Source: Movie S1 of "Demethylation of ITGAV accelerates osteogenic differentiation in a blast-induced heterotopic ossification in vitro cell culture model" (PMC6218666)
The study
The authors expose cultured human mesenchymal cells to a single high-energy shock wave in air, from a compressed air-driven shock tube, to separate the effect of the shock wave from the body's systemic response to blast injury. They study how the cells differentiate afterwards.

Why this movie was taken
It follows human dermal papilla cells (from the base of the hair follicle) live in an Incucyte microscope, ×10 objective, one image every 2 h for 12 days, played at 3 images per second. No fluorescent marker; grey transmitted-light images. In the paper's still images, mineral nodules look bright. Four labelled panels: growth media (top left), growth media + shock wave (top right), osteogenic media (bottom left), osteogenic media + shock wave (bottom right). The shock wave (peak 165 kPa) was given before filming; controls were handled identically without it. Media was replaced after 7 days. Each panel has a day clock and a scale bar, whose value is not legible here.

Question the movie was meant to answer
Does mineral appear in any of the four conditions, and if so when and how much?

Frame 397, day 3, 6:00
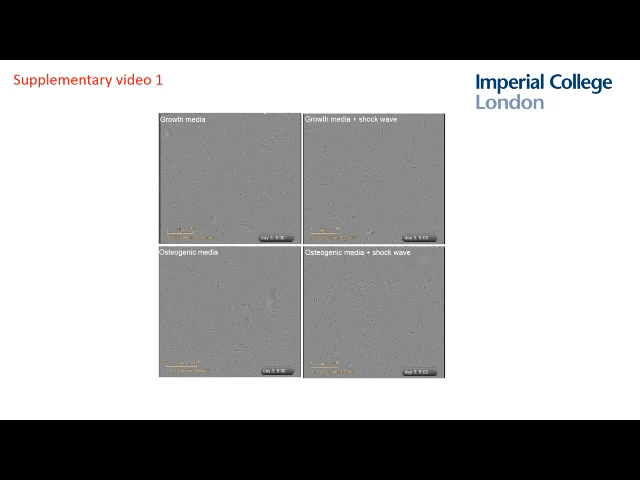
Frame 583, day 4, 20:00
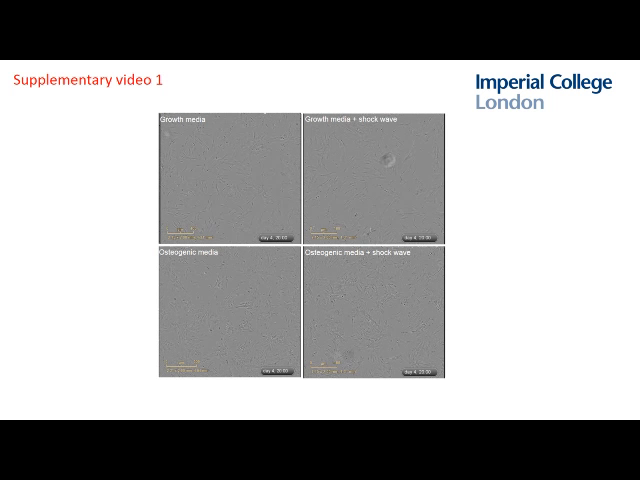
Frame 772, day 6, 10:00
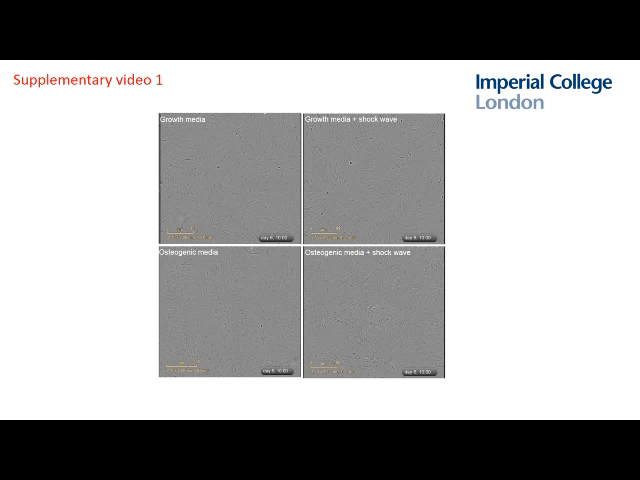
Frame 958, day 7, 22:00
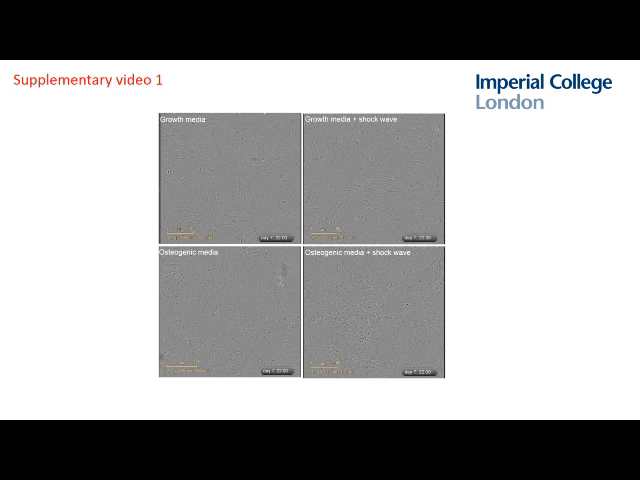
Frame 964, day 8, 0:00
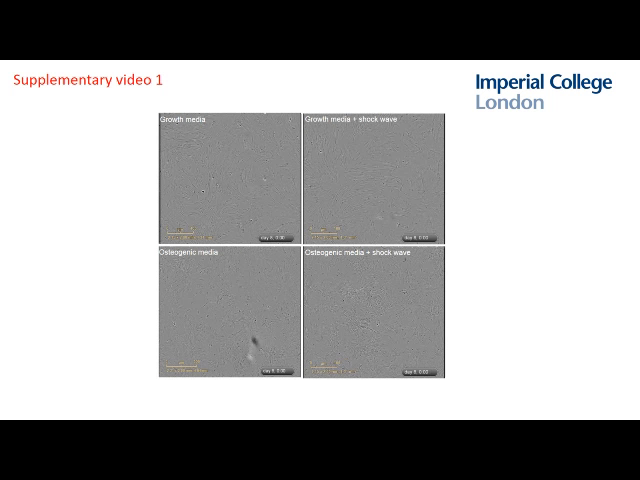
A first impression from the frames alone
A coarse texture in the layer marks the sites of the refractile bodies days before they appear. Seen: coarse, grainy patches arise in the shocked osteogenic layer from late day 2 to day 3 and, after allowing for whole-field shifts, stay on the same stretches of layer. Bodies on days 9-10 gather there, and the earlier analysis found a day 6 to day 10 map correlation of about 0.64 in both osteogenic cultures, against about 0.2 in growth media. Inference: local crowding, overlap or early collagen sets where bodies form, so the spatial decision is made about a week before visible deposits. Established: mineral in bone-forming cultures grows on collagen matrix. Caution: texture and bodies are both contrast features, so part of the match could come from fixed optical or thickness differences.

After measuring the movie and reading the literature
Early busy patches foretell where bright bodies form
In two of two dishes of hair-follicle cells in bone-inducing medium, and in neither growth-medium dish, the stretches of the layer that look busiest on days 3 to 5 are those where new bright bodies, possibly mineral, gather on days 9 to 11.

What is missing comes first: one dish per condition, no second movie, and no stain for nuclei, collagen or calcium. Place can be tested here; cause cannot.

Dermal papilla cells in osteogenic medium do not cover the dish evenly. By about day 3, groups of spindle cells lie beside flatter clearings. The first reader proposed that such coarse patches mark where bright bodies collect a week later. This holds in two of two osteogenic dishes.

The plate was reseated several times, and near day 6 the image content jumped about 30 pixels. An optical pattern would stay put; tissue would move. The match between early texture and late bodies follows the tissue, and texture from one dish does not predict bodies in another. Day 3-5 texture correlates with late bodies at 0.62 without shock and 0.38 with shock, both above every displaced map. Of blocks rich in bodies, 21 of 25 and 21 of 30 were already in the busier half.

One result went against this measure: plain growth medium gives 0.37 and 20 of 30 blocks, because busy areas always yield more bright pixels. A stricter test asks about new bodies only, days 9.6-11 minus days 8.2-9. Early texture predicts these at 0.36 and 0.30 in the two osteogenic dishes, above displaced maxima of 0.26 and 0.25, and at 0.01 and -0.08 in the growth dishes. The shocked case remains modest: after rescaling for local contrast it keeps 0.22, and its fine-scale part only just beats displacement.

The simplest account is a patch that persists. Osteogenic texture carries from days 3-4 to days 8-9 at 0.64-0.66, against 0.23-0.40 in growth medium. Once day 8-9 texture is known, early texture adds nothing in the shocked dish and no more in the unshocked dish than in growth medium. A separate early decision is therefore not supported. That texture is crowding is likely, since dark texture predicts bodies and flat area predicts few, but inferred. Bright pixels are only partly stable over 15 hours, so some may be rounded cells rather than mineral.

The paper uses the movie for speed alone. Its Fig. 1e shows cell bands and, in rat cells, networked mineral without shock; other figures do not address position. In mouse bone-cell cultures, condensations visible at day 3 were already seen to demarcate nodules that mineralise from day 9 (PMC6759523). What is left is a measured example in a non-skeletal human cell. Whether shock loosens the dependence is unlikely on these data, since the new-body values nearly agree.

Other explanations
1. Fixed optics, illumination, focus or display: about 2%. The peak follows the tissue shift; cross-panel r is near zero.
2. Contrast inheritance (busy areas simply yield more bright pixels): about 10% as the main cause, but a real contributor. For: GM 0.37 for all bright pixels; OM+SW falls to 0.22 on rescaling. Against: new bodies are predicted in OM 0.36 and OM+SW 0.30, but not in GM 0.01 or GM+SW -0.08. Not fully excluded, because a general contrast gain in osteogenic layers would also add bright pixels in busy areas.
3. Bodies are rounded or dying cells, commoner where cells are denser: about 25% for a substantial share; compatible with the crowding account of place, not with mineral. For: only 36% (OM+SW) and 15% (OM) of bright pixels are rematched within 1 px after 15 h. Against: chance is 0.08 and 0.03 and GM gives 0.09; bright pixels rise clearly only in osteogenic media.
4. Early matrix rather than cells as the texture: about 15%; cannot be separated, though the texture looks like cell bodies.
5. A shock-made prepattern: about 3%. The unshocked dish shows the link at least as strongly.

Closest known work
Nearest: PMC6759523 (opened). Live DIC and GFP-collagen imaging of mouse calvarial cultures follows a nodule from condensation at day 3 to mineral from about day 9; foci associated with cell condensations 'demarcate where the bone nodule will form'; motility falls with time. Same: order, timing, visibility in transmitted light, slowing. Different: bone cells with matrix reporter; no displaced-map test in the passages read. Left as new: a measured early-to-late position match in human dermal papilla cells, a non-skeletal cell.
PMC9852429 (opened): human iPSC time-lapse, aggregates then nodule; says dense 2D culture favours osteogenic commitment.
PMC3578868 (opened): time-course morphology predicts calcium by culture, not by position.
PMC5865259 (opened): live tetracycline staining of mineral; no early-position prediction in the passages read.
PMC6819367 (search abstract only): condensation and osteocyte-like differentiation in spheroids.
PMC4339579 (search abstract only): osteogenesis in BSP-knockout cultures depends on density.
PMC2538552: sought, not in the open collection.

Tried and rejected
Fixed-field optics: rejected by plate jump and cross-panel maps. Bright early specks as the whole cause: dark-only texture predicts as well. Broad gradient alone: OM survives a band-pass (0.44, max 0.24); OM+SW only just (0.22, max 0.19), below GM (0.25, max 0.39). Contrast inheritance as the main cause: new-body test argues against it in both osteogenic dishes. Separate early decision: not supported by partial correlation (OM 0.21, OM+SW 0.00, GM 0.23). Shock dependence of the link: rejected. Difference in body patchiness with shock: none found (CV 1.04 vs 1.10). Frame-to-frame registration of single images was noisy, so averaged texture maps were used.

